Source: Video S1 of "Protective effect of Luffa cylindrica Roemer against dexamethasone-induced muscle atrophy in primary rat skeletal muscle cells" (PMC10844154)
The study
The authors isolate myoblasts from the tibialis anterior muscle of 1-day-old Sprague-Dawley rats, grow them on Matrigel, and switch them to a medium with 5% horse serum at about 90% confluency so that they differentiate into myotubes. They then test the extract, with or without dexamethasone, on these cells.

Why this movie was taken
It is part of the basic description of the culture, cited before any treatment is described; the cells are probably untreated, but the caption does not say so. It shows living, apparently unlabelled cells in transmitted light, in a single panel. It is a screen recording: the toolbar and the Bandicam watermark at the top belong to the software. The 4x button appears selected, but the magnification is not stated. There is no clock or scale bar, and the frame interval and day of differentiation are not given. About half of the frames are repeats.

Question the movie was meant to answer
What do living primary rat muscle cells look like, and how do they behave, in culture as they differentiate into myotubes?

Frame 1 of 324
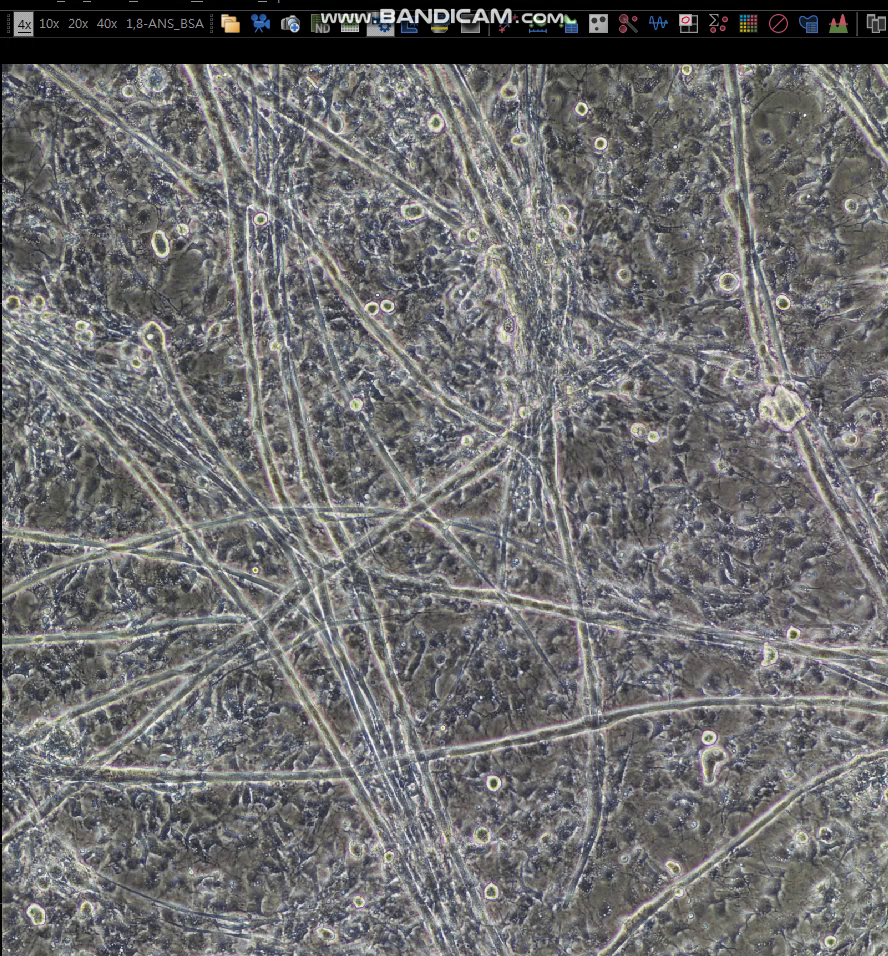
These primary rat muscle cells are well into differentiation: many myoblasts have already fused into long myotubes, which run across the field singly and in parallel bundles. In muscle cultures generally, serum reduction pushes myoblasts out of the cell cycle; myogenin and related factors switch on muscle genes, and the cells align and fuse through myomaker and myomerger into multinucleated syncytia that assemble sarcomeres. The smooth, phase-bright edges of these tubes suggest thick, rounded bodies held under tension between their attachments. They cross at many angles, as expected where Matrigel gives adhesion but no single direction.

Beneath them lies a dense carpet of small, flat cells, probably unfused myoblasts mixed with fibroblasts, since neonatal muscle isolates usually contain both. The scattered round, bright cells are loosely attached, and may be dying or detached. One thick myotube carries a bright, lumpy swelling, perhaps a damaged or retracted segment or a clump of cells stuck to it.

The movie asks how these living cells behave. Mature rat myotubes in other cultures often twitch spontaneously, when membrane depolarization releases calcium from the sarcoplasmic reticulum and myosin pulls on actin. A single frame cannot show whether these do; coordinated shortening along individual tubes would be the test.

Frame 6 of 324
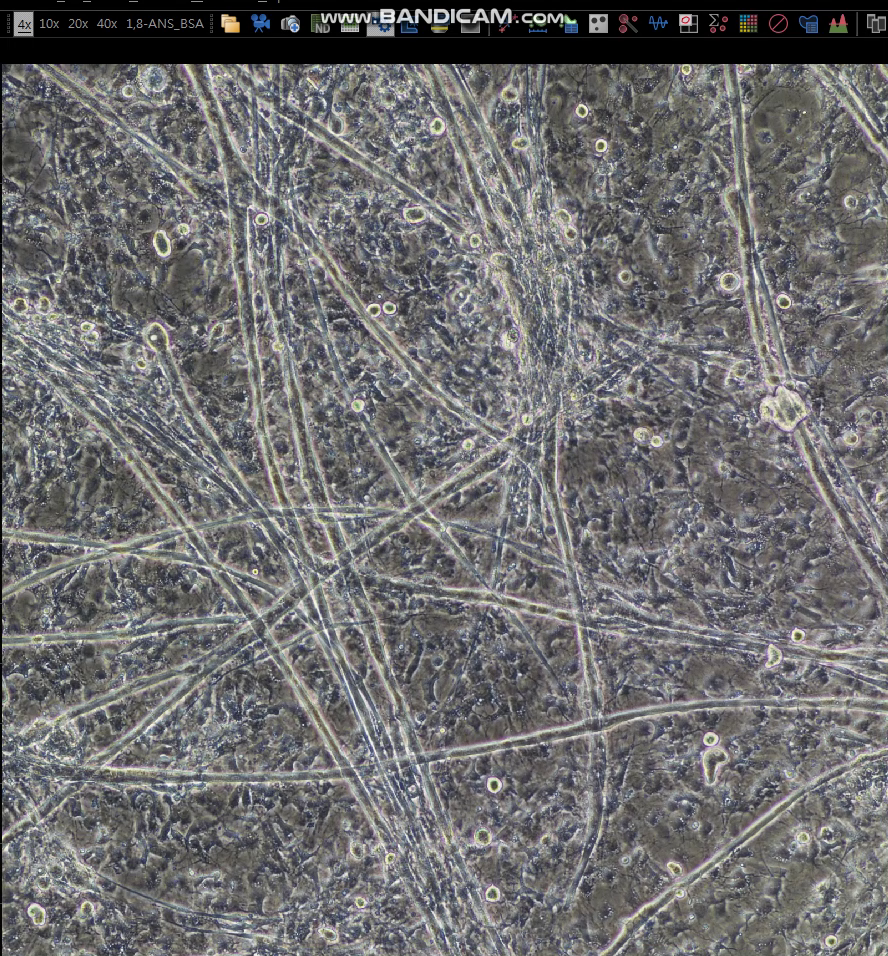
These myotubes can already contract: the recording seems to open in the middle of a twitch, and several groups of tubes are now letting go. In the fanned bundle at the left edge, the outer end and the round cells beside it slip inward within about three frames and then stop, while the middle of the bundle moves less. In the upper central bundle, the crossing slides down along the bundle's own axis, fast at first and more slowly by the current frame, with less movement nearer the bundle's top. The two ends of the nearly horizontal bundle spread apart at the same time. The thick myotube with the lumpy swelling and cells at the far left stay almost still, so this is not stage drift.

A quick start that slows and halts is what elastic recoil looks like once myosin releases actin, so relaxation is more likely than shortening, although the pull itself came before the first frame and was not seen. Round cells and nearby carpet cells are probably carried passively, through contacts and matrix. The likely drive is spontaneous membrane depolarization releasing sarcoplasmic calcium: newborn rat myotubes grown on Matrigel in another study contracted spontaneously together with action potentials (PMC5095645). Neither voltage nor calcium is visible here, and the unknown frame interval prevents a speed estimate.

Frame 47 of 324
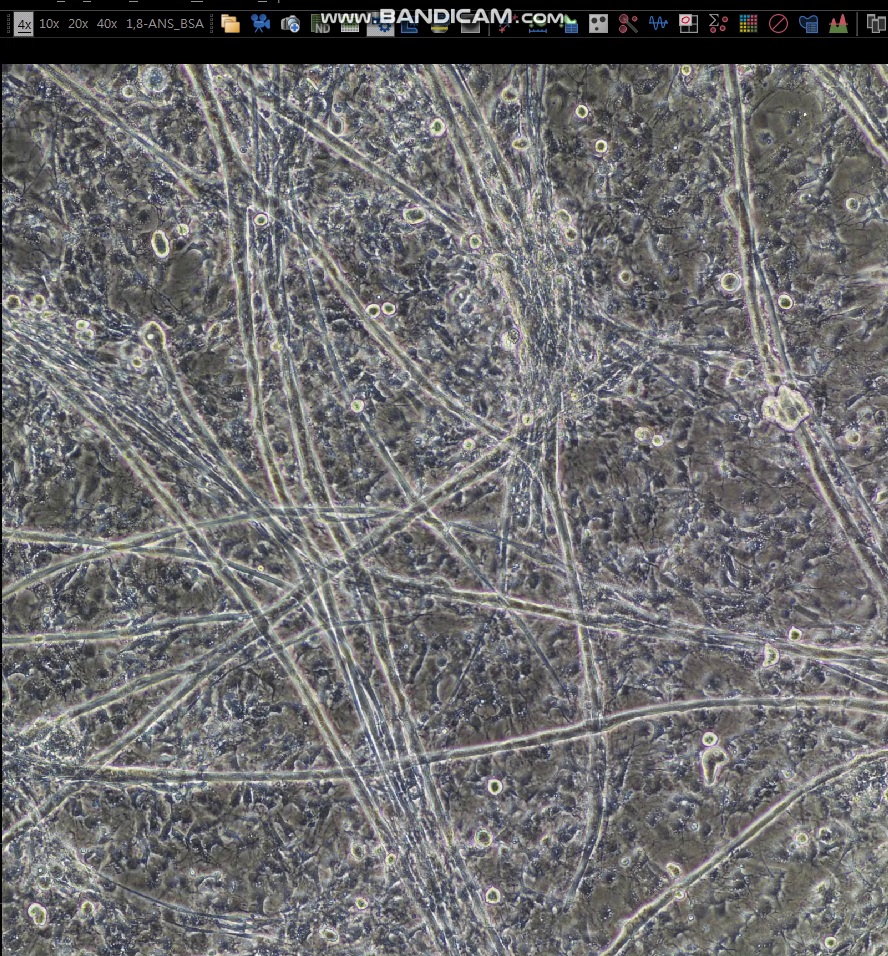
At least six groups of myotubes twitch one after another, so contraction is widespread but not synchronous. The thick tube with the lumpy swelling goes first, around frames 14 to 18: it narrows, its core brightens, the swelling is drawn up along the tube, and both recover. The lower-right tissue is then pulled outward at about frame 27, most strongly at the field's edge, so the shortening tubes probably lie beyond it. Tubes on the left-hand side next tug a small bright particle beside the central crossing outward. Around frames 38 to 42 the upper central bundle draws its crossing up along its own axis, carrying nearby cells a shorter way, and lets it back down.

As that bundle relaxes, the nearly horizontal bundle pulls its inner end toward its middle. In the current frame the left-hand fan's outer end and its round cells have jumped outward, toward the fan's roots beyond the field. The fan has held its inward position since frame 6, so the outward jump is probably the active pull; it has not yet relaxed.

Separate timing is expected if tubes depolarize on their own without nerve input. In muscle generally, relaxation follows when SERCA pumps calcium back into the sarcoplasmic reticulum and stretched tubes and matrix recoil; neither is visible here. Return to the same positions suggests the attachments held.

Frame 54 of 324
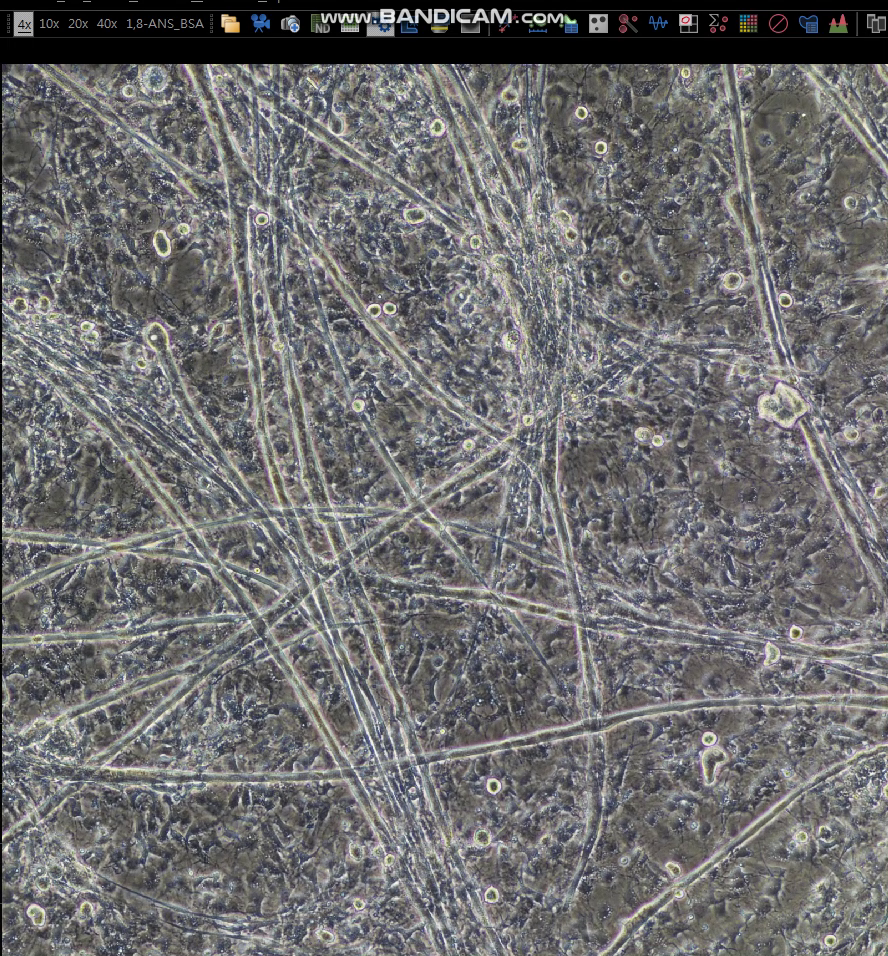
The left-hand fan relaxes and the thick myotube carrying the lumpy swelling then starts another twitch. About midway, the fan's outer end and its round cells slip back inward to where they sat before, completing a brief outward pull. Afterward the thick tube above the swelling turns broad and hazy, then becomes a narrow band with a bright core, while the swelling shifts up along the tube and sideways. This repeats the change seen early in the previous interval, so this tube twitches recurrently.

Cells on the dish nearby stay sharp, so the tube has probably moved in depth: as myosin tightens it, a tube anchored mainly at its ends can lift or bow off the carpet. Some apparent broadening could be true bulging of a shortening segment, but defocus makes width unreliable. The swelling travels with the tube, so it is attached, and whatever its origin, it does not stop contraction. The upper central bundle stays at rest, and the fan lets go before the thick tube moves, which fits separate pacing. The thick tube has not yet relaxed.

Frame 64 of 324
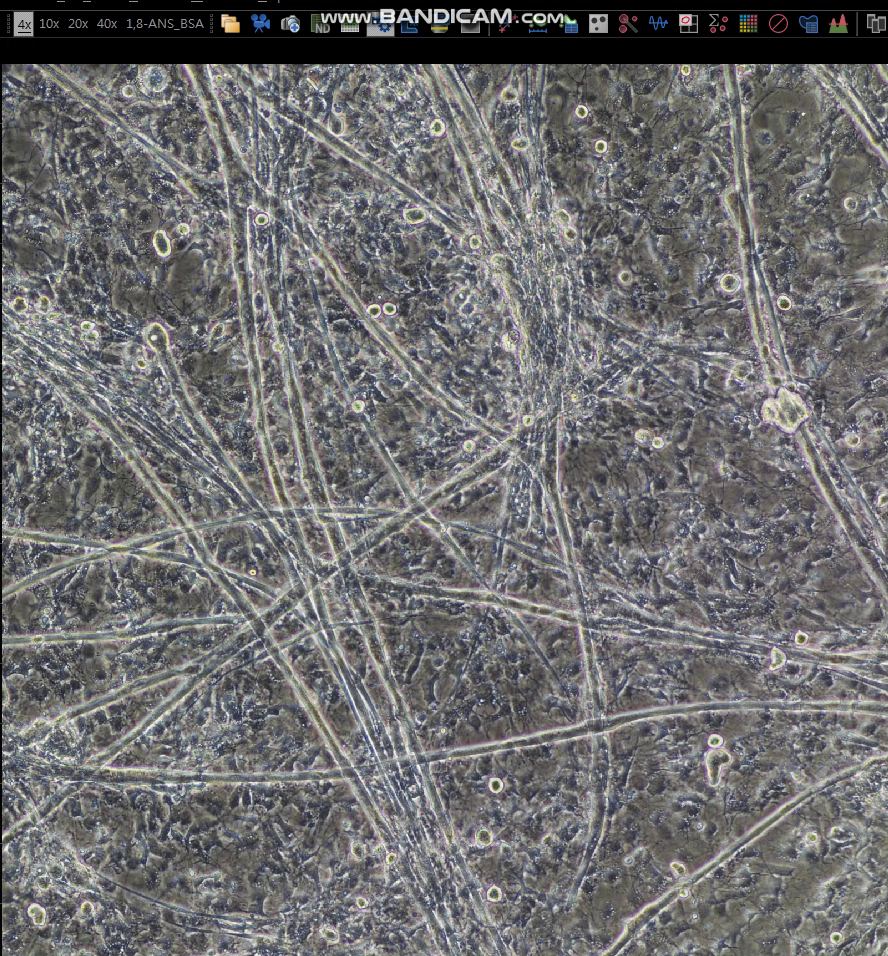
The thick myotube with the lumpy swelling is relaxing, so its contraction now looks like a completed twitch. The tube again shows a broader body with two distinct edges above and below the swelling, and the swelling slides back down along the tube. Probably calcium has been cleared, myosin has let go of actin, and the tube has sunk back toward the carpet under elastic recoil; the recovered focus fits that better than real thickening.

As it recovers, tubes on the left-hand side tug the small particle by the central crossing outward again, as they did around frame 30. Late in the interval, another group of cells at the lower right is carried outward, also a repeat. Round cells beside the nearly horizontal tubes and nearer the field's edge move furthest, with less movement toward the centre, so this is local strain rather than stage drift. Tubes shortening beyond the field are the likeliest pullers. The left-hand fan and the upper central bundle are at rest, so activity remains uneven across the culture.

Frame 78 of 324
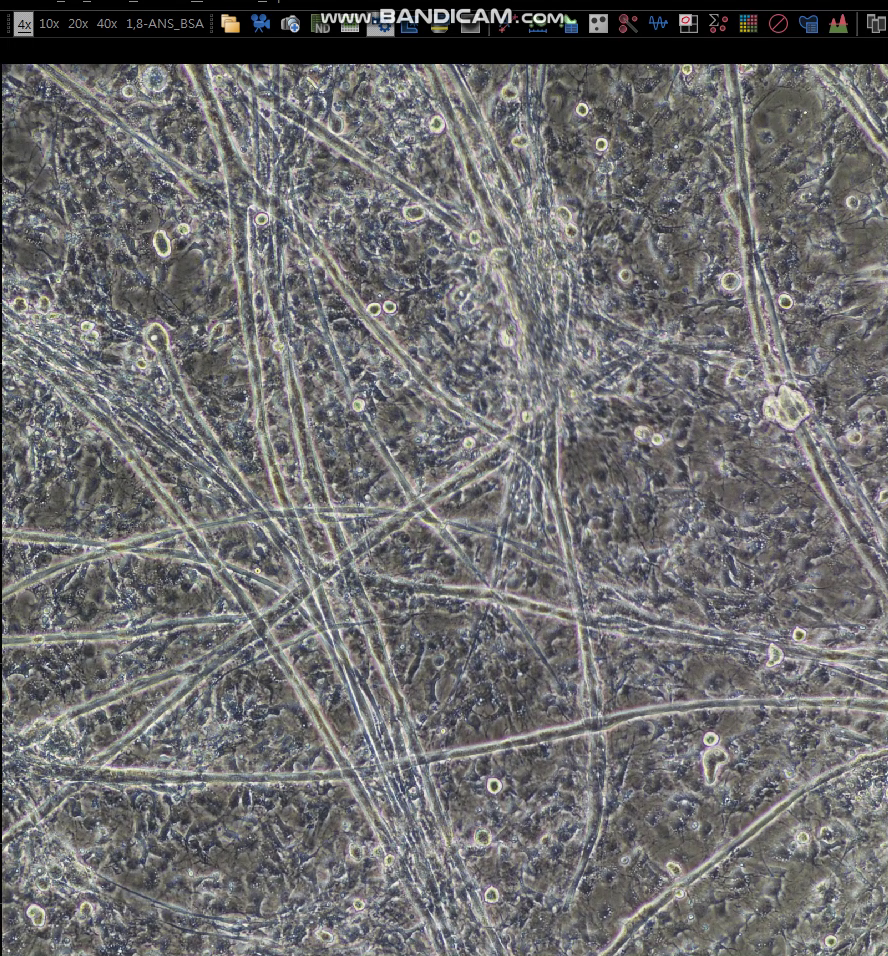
The lower-right tissue recoils inward, so its outward excursion at frame 64 was reversible. Round cells below and beside the nearly horizontal tubes shift back toward the centre, those nearer the edge moving furthest, and the long tube crossing them is carried the same way. Most of the shift happens early, and then the tissue holds. Probably tubes beyond the field stopped pulling and the stretched tubes, matrix and cell contacts sprang back, though active shortening on the inner side would look the same.

At the very end, the upper central bundle appears to start another contraction: its strands blur around the crossing, and neighbouring round cells and the nearly horizontal tubes edge toward it. The blur suggests fast motion or lifting out of focus as myosin tightens the tubes. A second event here would support recurrent twitching, but relaxation is not yet seen. The left-hand fan stays still, so activity remains local.

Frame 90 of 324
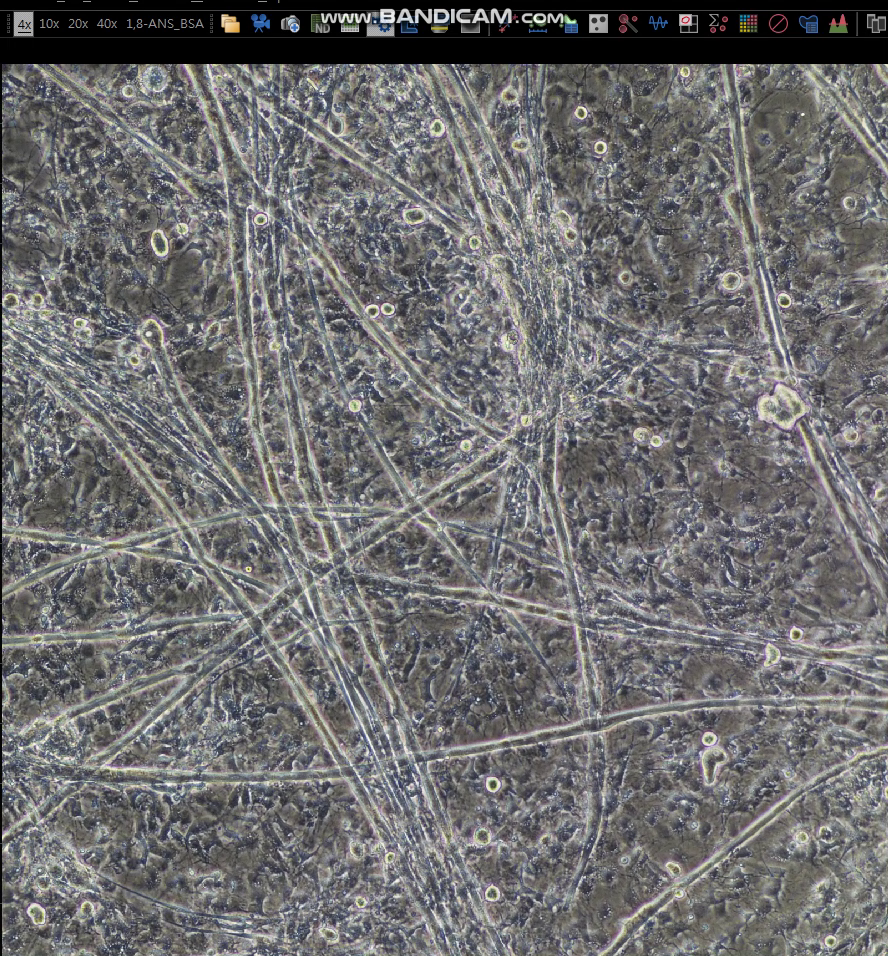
The upper central bundle completes another twitch, and then the left-hand fan and the thick myotube contract almost together. The bundle's crossing is pulled further up at first, then slips back down with its neighbouring round cells, as expected if calcium is cleared and the stretched tissue recoils. This supports the contraction I suspected at frame 78 and shows the bundle is recurrently active.

Only at the very end does the thick tube change again from a broad, two-edged body to a narrow band with a bright core, while the swelling shifts up and sideways, a third twitch of the same kind. In the same step the fan's outer end jumps outward, with movement fading toward the centre, and tubes by the central crossing pull the small particle the same way. The fan's jump repeats its frame 47 pull from a long rest, so it is probably active shortening of fan tubes beyond the field. None of these has yet relaxed.

The fan and the thick tube moved at different times around frame 50, so their meeting here may be chance. It does not show coupling, and neither does it exclude it.

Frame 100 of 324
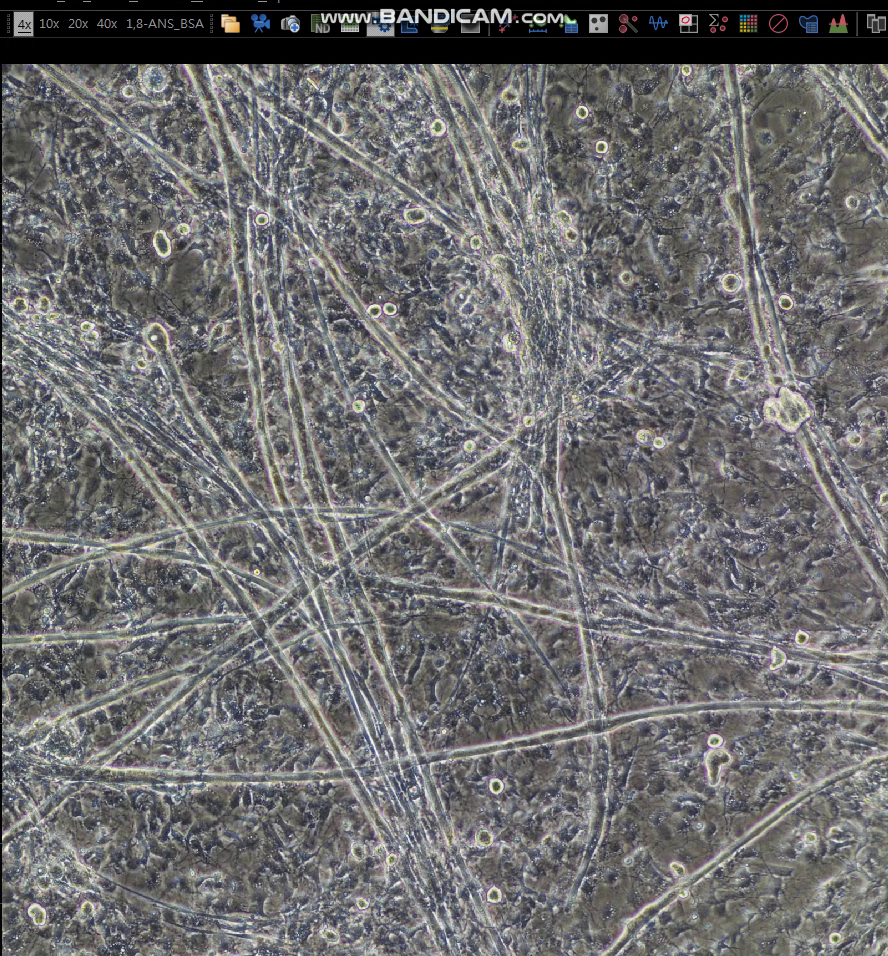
The left-hand fan and then the thick myotube relax, and the lower-right tissue is pulled outward after both. The fan's outer end and its round cells slip back inward over several frames, slower than the single-step jump that pulled them out, and stop at the position they held before. An abrupt pull followed by a slower return is what active shortening and elastic recoil would give. The small particle by the central crossing returns too. Just afterward, the thick tube changes from a narrow band with a bright core back to a broader, two-edged body. Its swelling shifts a little further sideways, so it need not retrace exactly the same path each time.

Only in the last picture of the interval does the lower-right tissue move outward again, as at frame 64, with cells nearest the field's edge moving most. Cells at the top and lower left barely move, arguing against stage drift. The fan has already relaxed when the lower right is strained, so nothing here links the two. The lower-right return is not yet seen.

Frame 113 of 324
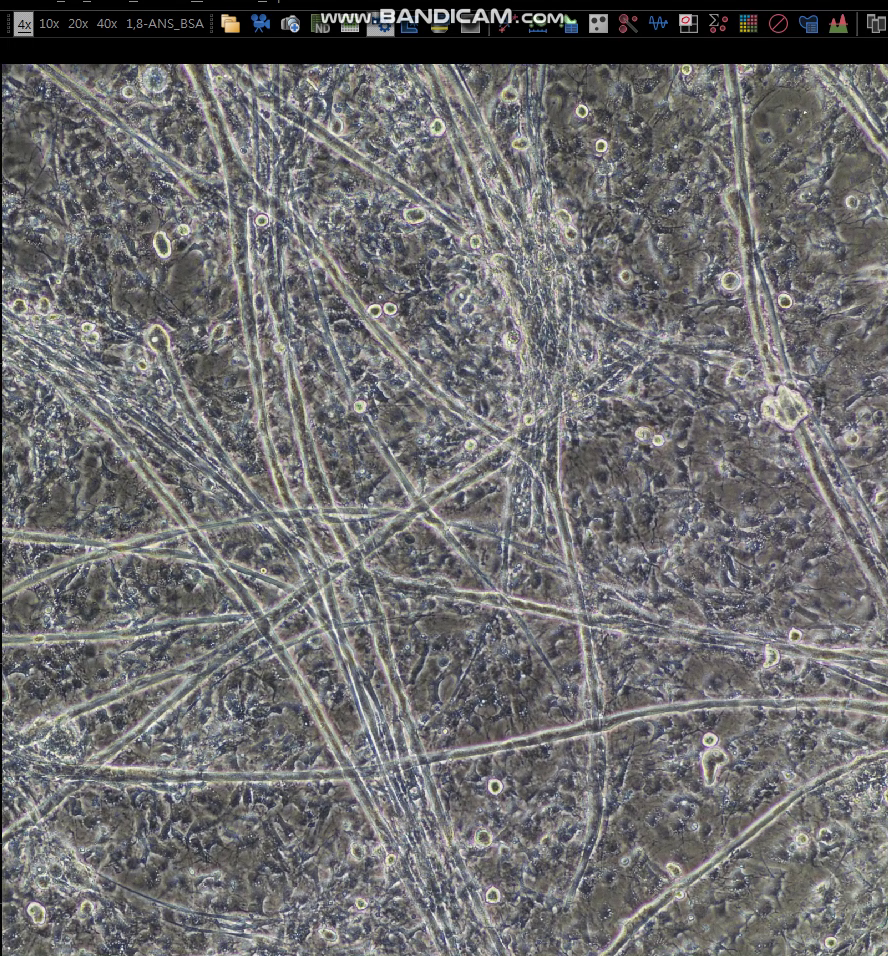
The lower-right tissue completes another out-and-back movement, and at the very end the nearly horizontal bundle twitches. The tissue first holds its outward position, then shifts inward quickly and stays there, carrying the round cells beside the nearly horizontal tubes and the irregular pair below them. Elastic recoil after tubes beyond the field let go explains this well, and repetition since frame 27 shows that the region is recurrently strained.

In the current frame, after a pause, the bundle's two ends are drawn toward each other. The central crossing and the start of the bundle move strongly outward along it, while the round cells at its far end move a shorter way inward. Opposite movement of the two ends points to shortening within the bundle itself, with myosin pulling on actin, rather than recoil of the tissue around it. This repeats the inner end's movement around frame 44, and it has not yet relaxed.

The left-hand fan stays at its inward, probably resting, position. The thick tube shows no new twitch, only a slight passive shift of its swelling.

